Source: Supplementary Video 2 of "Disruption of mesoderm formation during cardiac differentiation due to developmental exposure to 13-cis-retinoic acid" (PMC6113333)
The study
The authors differentiate human pluripotent stem cells (the embryonic line H1 and the induced line C15) into cardiomyocytes as a monolayer on a coated plate, with or without the acne drug isotretinoin (13-cis-retinoic acid) in the medium, and ask whether and how the drug affects early differentiation.

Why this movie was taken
It documents the control condition for the H1 line, cells taken through the cardiomyocyte protocol without isotretinoin; a companion movie shows the C15 line. The text cites it for control cultures after day 7 of differentiation; the exact day is not given. The picture is greyscale transmitted light with no fluorescent marker or stain, in a single panel. The white round button at left, the arrows at top right and the black borders appear to be the recording device's screen interface, not part of the sample. There is no printed clock or scale bar; frame interval, playback speed and magnification are not stated. The file has 151 frames.

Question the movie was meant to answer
What do untreated H1 cultures look like and do at this stage of the protocol, and is any activity the same across the field?

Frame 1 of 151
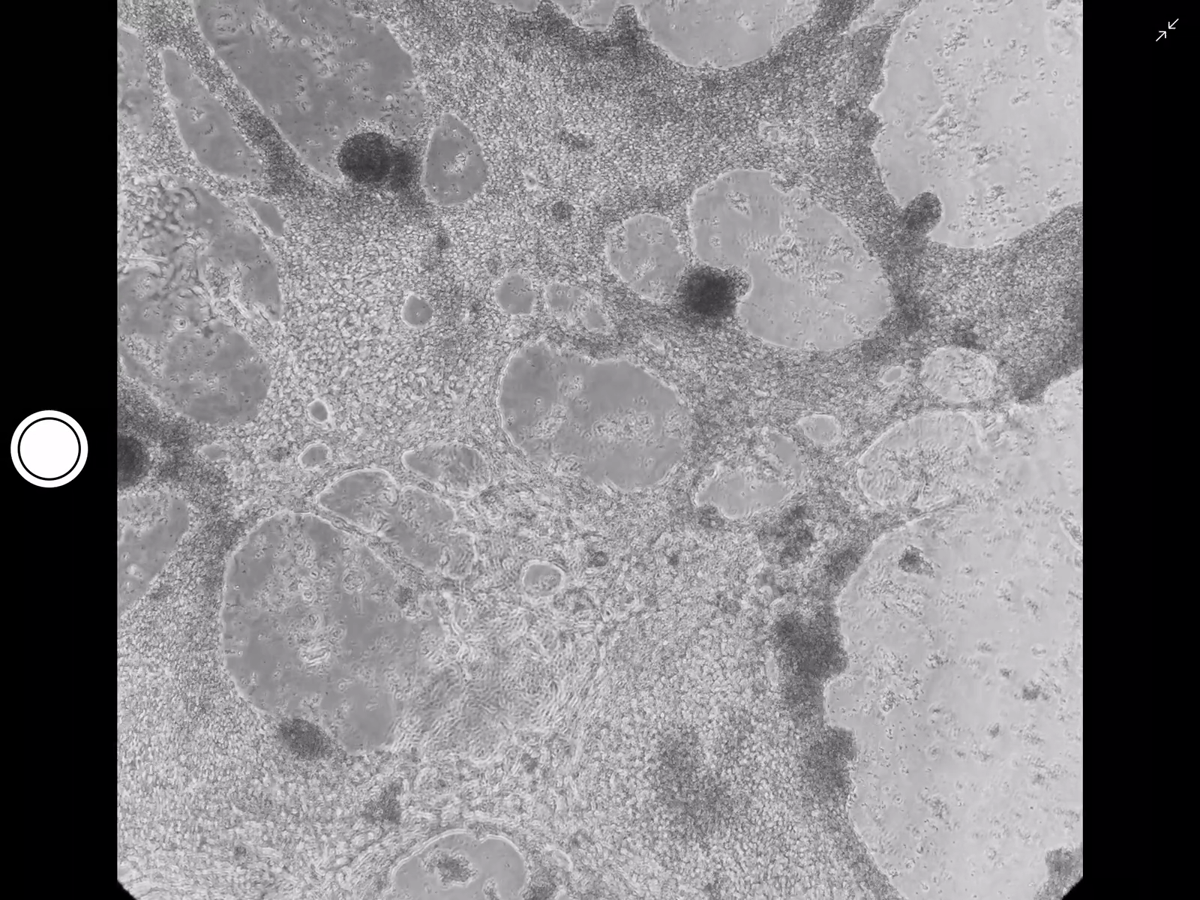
The untreated H1 cells have built a continuous but perforated sheet: tightly packed small cells form broad bridges around rounded, smooth-rimmed gaps, whose floors hold only scattered cells or debris. The rounded rims suggest a cohesive tissue under tension that has pulled back from the plate, although cell loss could also have opened the gaps. Cells have piled up in the darker cords and in the near-opaque knobs at several gap edges, where more layers block the transmitted light. Below the central gaps, elongated cells lie in aligned swirls, so the sheet is not uniform; these could be stromal-like cells or stretched muscle precursors, and without a marker I can't say which.

In other monolayer protocols, cells pass through mesoderm and cardiac progenitor stages and begin beating spontaneously at roughly days 7 to 10. Immature cardiomyocytes depolarise on their own, calcium entry and release drive the sarcomeres, and gap junctions carry the impulse to neighbours, so well-coupled regions contract together. This control shows what differentiation yields without isotretinoin.

One still frame shows architecture, not contraction or cardiac identity. The test is whether the bridges and gap rims shorten and relax repeatedly, and whether distant regions do so together, separately or not at all.

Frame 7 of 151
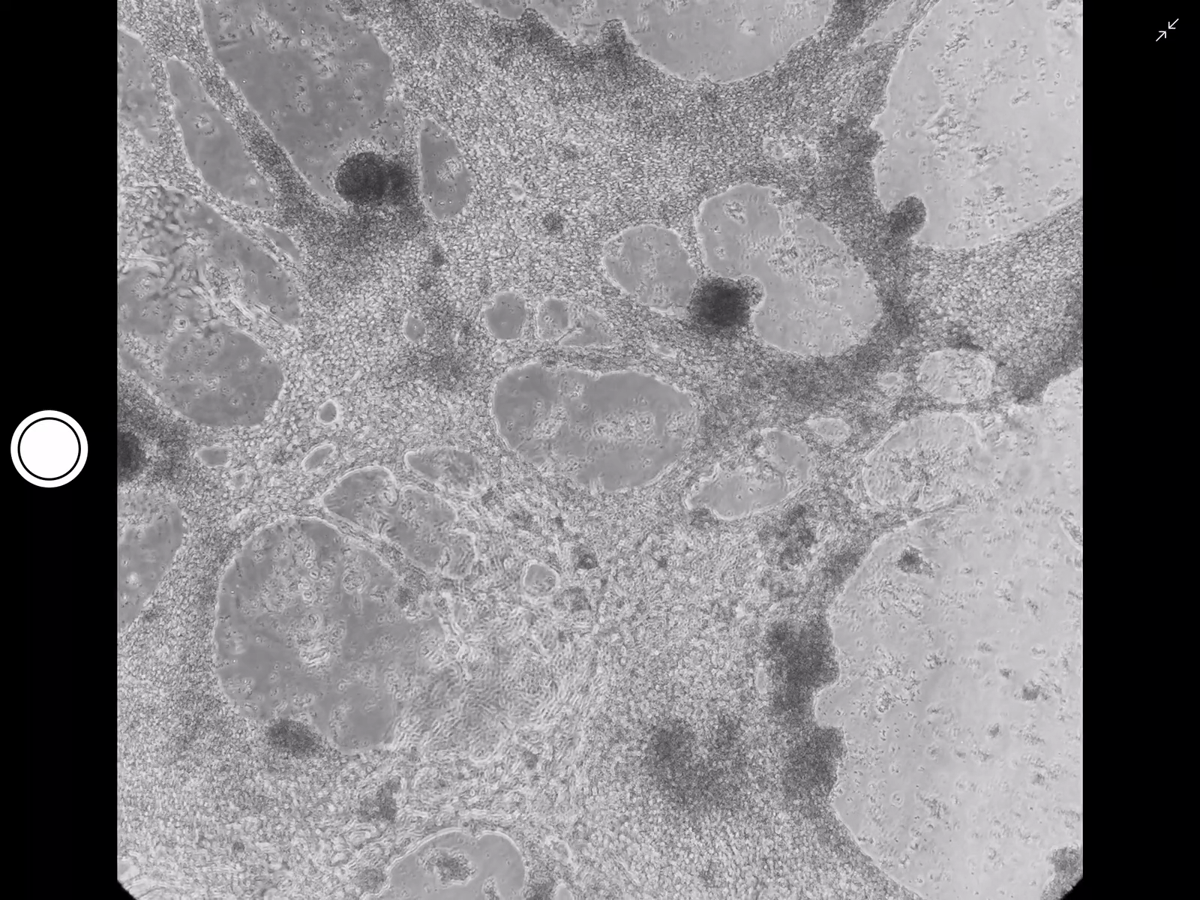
The sheet is now pulling inward on itself, most likely the shortening phase of a cardiomyocyte contraction. The upper tissue and its dense knob travel down toward the middle, the left-hand gaps shift inward, and the thick clumps beside the large lower-right gap move inward slightly, while debris on the gap floors stays put, so the whole plate has not shifted. The central gap is flattened as its upper rim descends and its lower rim hardly moves. Between the converging regions a small gap narrows and the tissue darkens, as expected if cells bunch up and thicken while they shorten.

The movement starts gently and builds without reversing yet. Calcium-triggered sarcomere shortening, pulled through cell-cell junctions, would explain it, but some regions may be passively dragged: the aligned swirls barely move. Slow retraction of the sheet remains possible until it recoils, so relaxation is the next test.

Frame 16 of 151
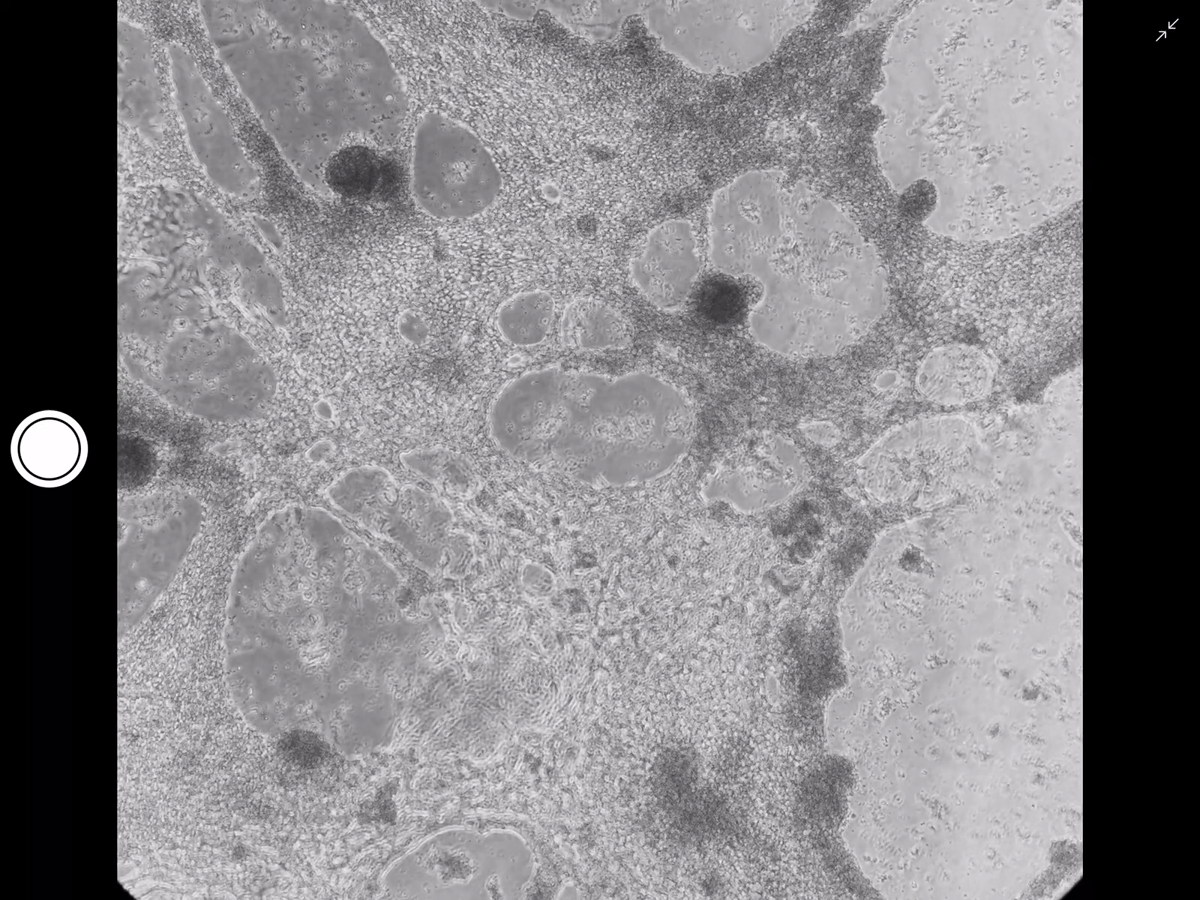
The contracted middle of the sheet is letting go, while tissue nearer the upper right appears to take up the shortening. The small pinched gaps above the central gap reopen and the dark tissue beside them thins, as expected when sarcomeres relax and bunched cells spread again. The dense clumps along the large lower-right gap swing back outward. The bridge below the uppermost gap darkens, and its neighbours are drawn toward it: the left lobe of the gap beside the central knob is squeezed, while the gap next to the upper-left knob widens. Most of this happens after frame 11. Debris on the gap floors stays put, so the tissue itself is moving.

This reversal weakens steady retraction and favours contraction, probably as calcium is cleared from the cells. The release is incomplete: the central gap remains flattened, and the large left gap's outer rim keeps moving inward. Regions may be firing in sequence or independently, though passive pulling between them could also produce the offset; repeated beats should distinguish these.

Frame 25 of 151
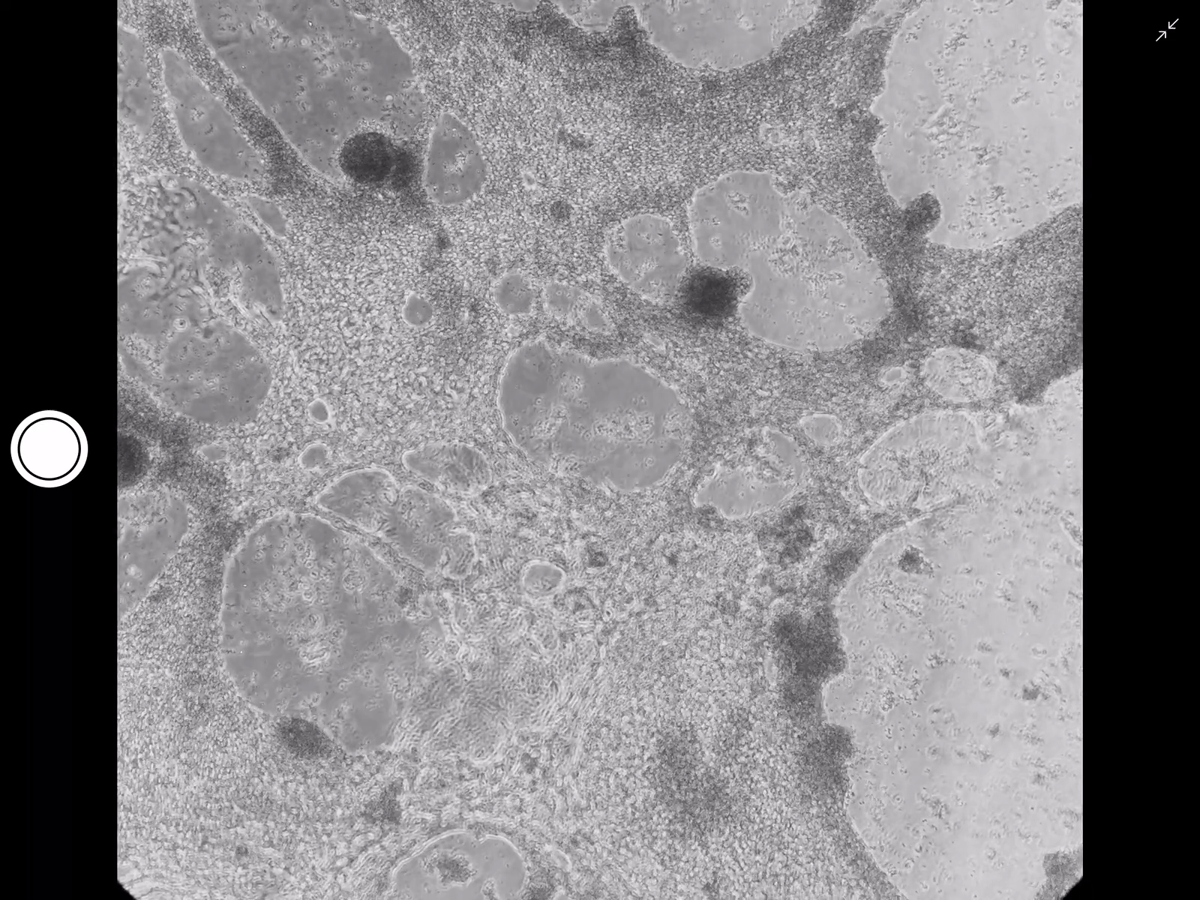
The bridge between the two large right-hand gaps now shortens while the one beneath the uppermost gap relaxes. The upper-right bridge lightens as its cells spread, the central gap regains height as its upper-left rim rises, and the squeezed left lobe beside the central knob opens. The right-hand bridge darkens first at its outer end, by the edge of the field, at about frame 17, and about five frames later at the inner end that joins the sheet; the small knob on its upper rim is drawn down toward it. Activation is therefore probably travelling inward along the bridge from a source near or beyond the field edge, not arriving from the upper right.

Toward the upper left, the gap beside the knob, stretched earlier, now narrows, mostly after frame 19, and dark spots in the neighbouring tissue move closer together. That could be elastic recoil once the upper-right pull ended, or another local contraction; shape alone cannot separate them. The small gaps above the central one shift that way and shrink, reversing part of their earlier reopening.

Shortening at different times argues against one synchronous twitch, and the orderly spread along the bridge favours a slowly conducted impulse. Independent pacemakers remain possible until a second beat shows whether the order repeats.

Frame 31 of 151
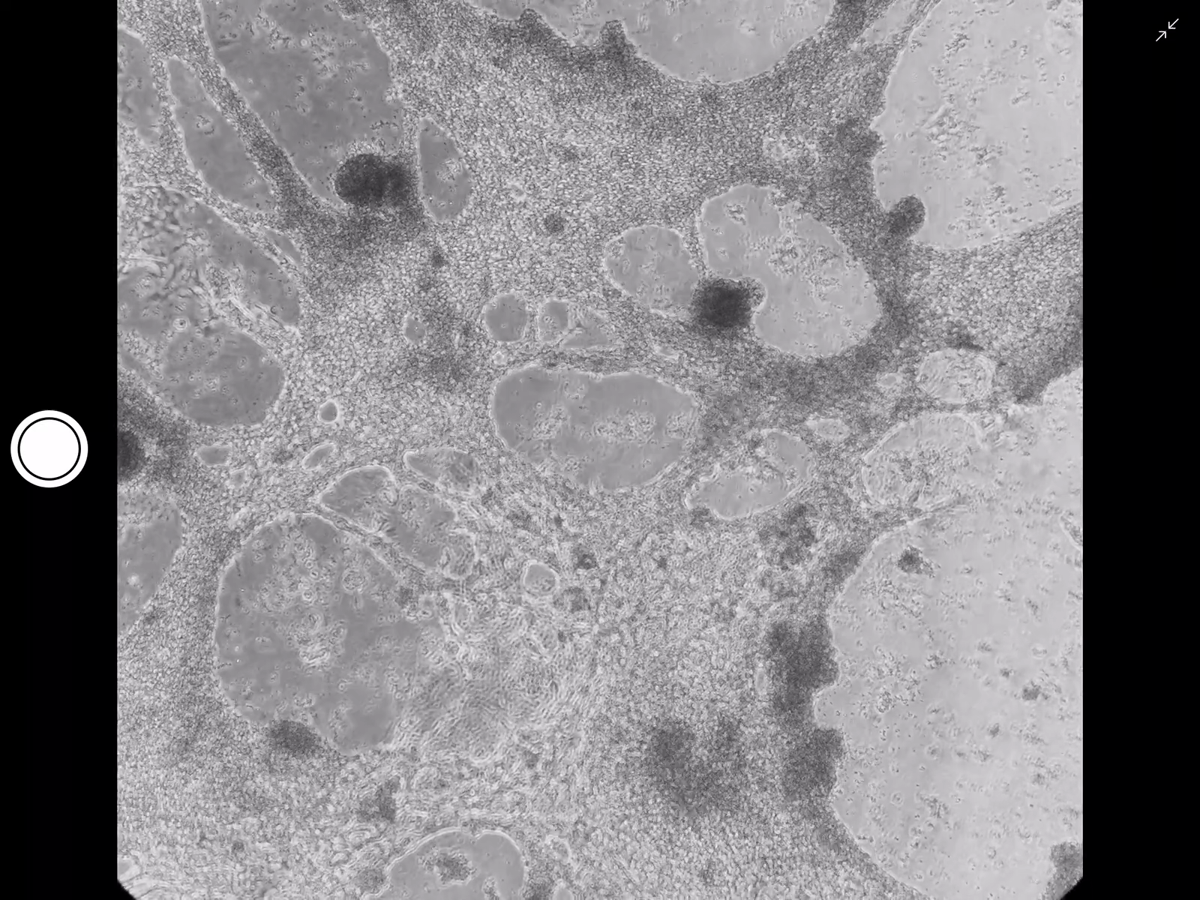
The middle of the sheet is contracting a second time, in nearly the same pattern as before, which makes rhythmic beating by cardiomyocytes the best reading and steady retraction very unlikely. The upper-left knob again travels down toward the centre, the left-hand gaps shift inward and the lower-right clumps swing in. The central gap flattens again as its upper rim descends while its lower rim holds. Tissue between the upper-left knob and the central gap darkens from about frame 28, blurring a small gap there, probably where actively shortening cells bunch up.

Meanwhile the right-hand bridge relaxes and its shortening moves on into the tissue it joins. The right rim of the gap beside the central knob darkens from about frame 26 and pulls the small knob toward it; that gap's lower rim, next to the central gap, follows at about frame 29. The impulse seems to fork around this gap. The uppermost gap deepens as its lower rim is drawn down, possibly by passive pulling.

The sheet is therefore still out of phase with itself. One repeat of the middle cannot exclude independent pacemakers; the test is whether the upper right follows again after the same delay.

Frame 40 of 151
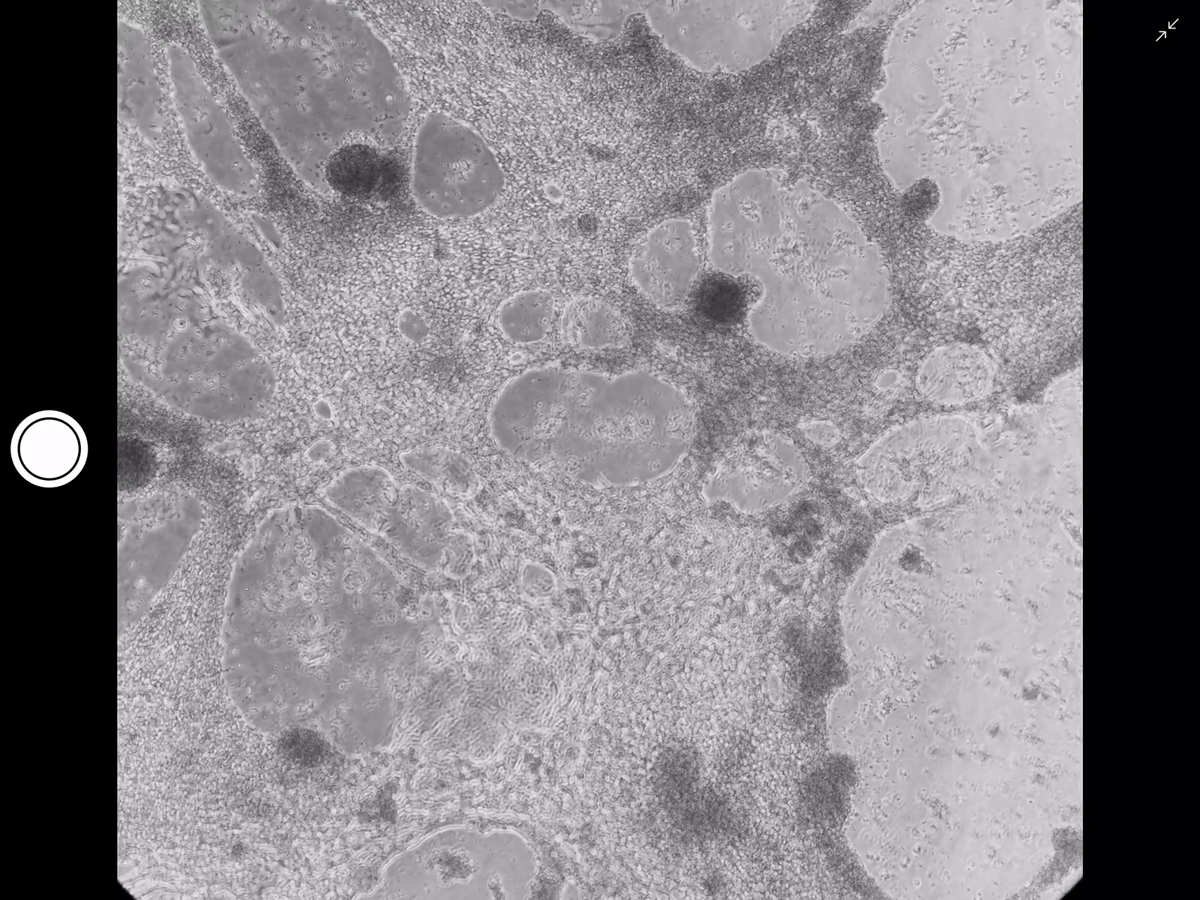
The upper right is contracting again, at about the same point in the cycle as before, and its shortening appears to come from the right rim of the gap beside the central knob. That rim was already darkening when the bridge beneath the uppermost gap began to bunch up, at about frame 33. The bridge then pulls its neighbours in, squeezing the left lobe beside the central knob and stretching the gap next to the upper-left knob, mostly after frame 35. Meanwhile the middle relaxes: the upper-left knob moves back outward, the small pinched gaps above the central gap reopen as the bunched tissue spreads, and the lower-right clumps swing out. A second limb darkens the strip above the central gap progressively from right to left from about frame 34.

The repeated order favours electrically coupled regions, probably with slow conduction through patchy gap junctions or narrow bridges, over unrelated pacemakers. Two cycles cannot exclude separate pacemakers with similar rates, or a stretch-triggered response.

The central gap again stays flattened, and the large left gap's outer rim moves inward, so release is uneven. The aligned swirls barely move, consistent with weakly contractile or well-anchored cells.

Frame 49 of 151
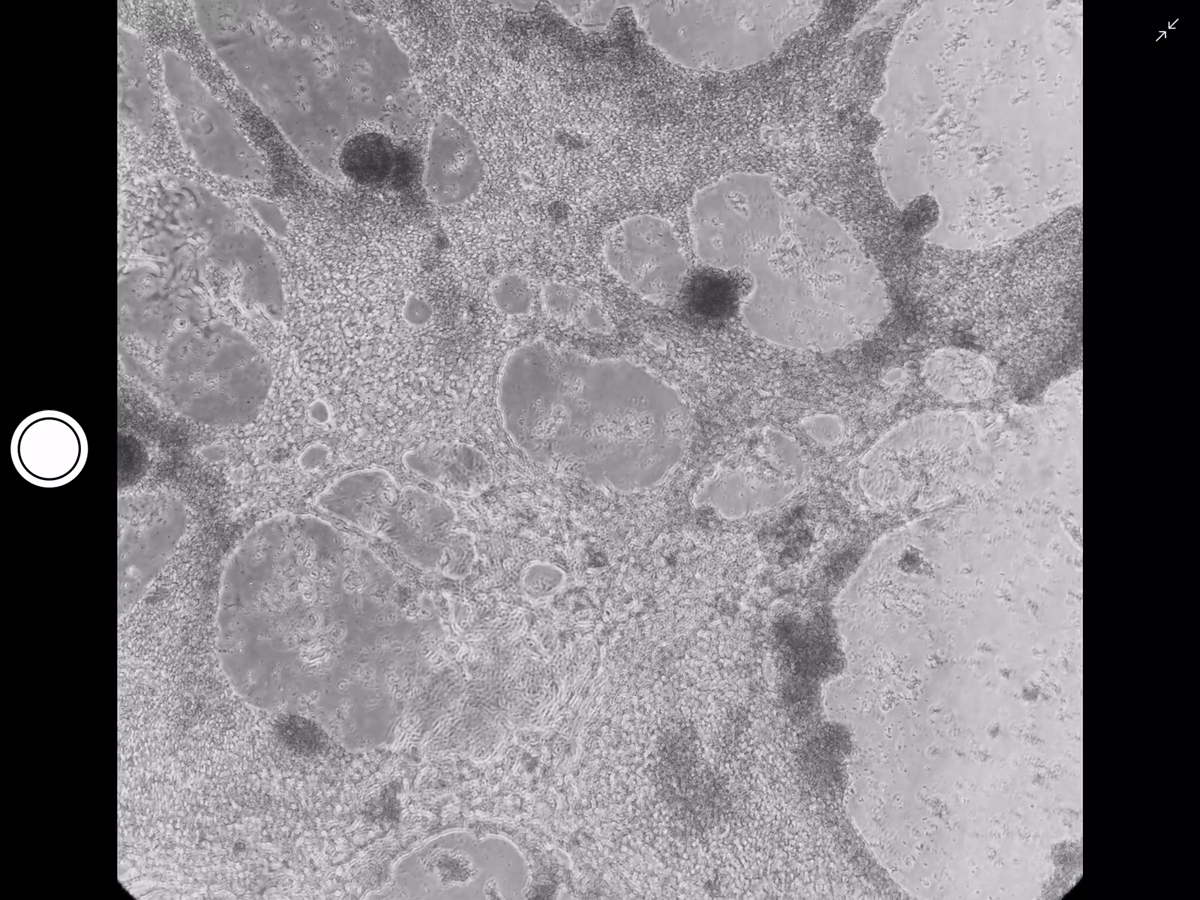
The next impulse enters the right-hand bridge as the upper-right tissue relaxes. The bridge beneath the uppermost gap lightens, the squeezed left lobe beside the central knob reopens, and the central gap regains height, mostly by frame 45. The right-hand bridge again darkens from its outer end, at about frame 40, to its inner end, at about frame 45, and draws its small knob down as its cells bunch up. By frame 49 the shortening has reached the right rim of the gap beside the central knob.

The same inward route has recurred after about 23 frames, which strengthens the case that these regions are coupled, probably by gap junctions across slowly conducting bridges. Independent pacemakers would need nearly identical rates to hold this order; two cycles cannot exclude that.

The gap beside the upper-left knob narrows again, with both rims approaching and the knob itself moving toward it. Recoil of the far rim alone would not bring the knob in. The tissue on the gap's far side darkens from about frame 40, after the upper right did, so the previous impulse is probably spreading leftward into it; pull from neighbouring tissue could contribute.

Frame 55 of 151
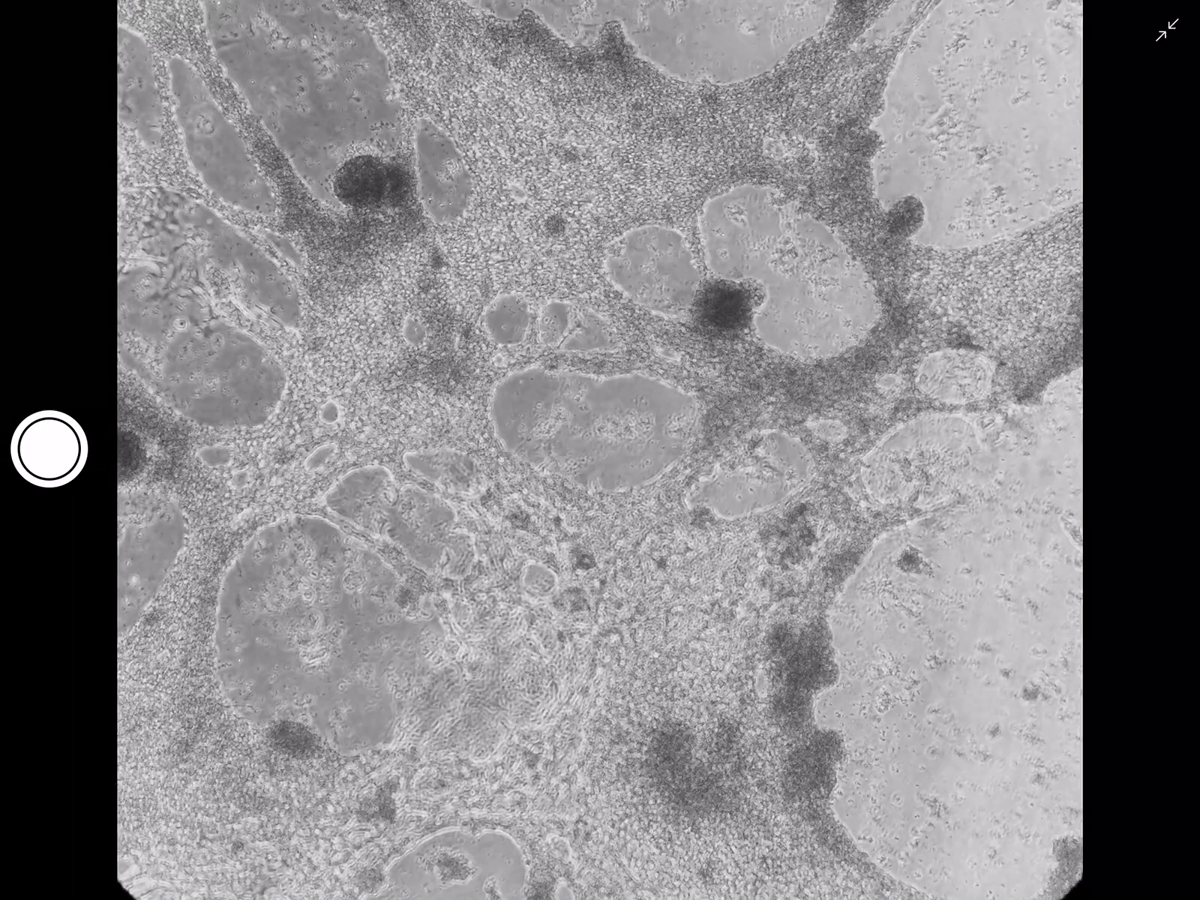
The middle of the sheet is in its third contraction, about 23 frames after the last, so its rhythm is regular. The upper-left knob moves down, the left-hand gaps shift inward and the lower-right clumps swing in. From about frame 51, tissue below that knob and above the central gap darkens in patches, probably where shortening cells bunch up. The central gap loses height but also lengthens sideways as tissue to its right darkens, so contraction beside it may be pulling on its rim.

The middle is probably being reached by two impulses at once. Tissue right of the central gap darkens at about frames 53 to 54, as the newest impulse arrives from the right-hand bridge along the lower rim of the gap beside the central knob. The left patch lies at the far end of the path that the previous impulse was following leftward. Meanwhile the right-hand bridge lightens as it relaxes, without a field-wide pause.

Automatic firing by a pacemaker group beyond this bridge, driven by membrane currents and calcium cycling, could set the rhythm. Re-entry elsewhere in the dish could send in the same regular train, and slow mechanical relaxation could hide an electrical rest.

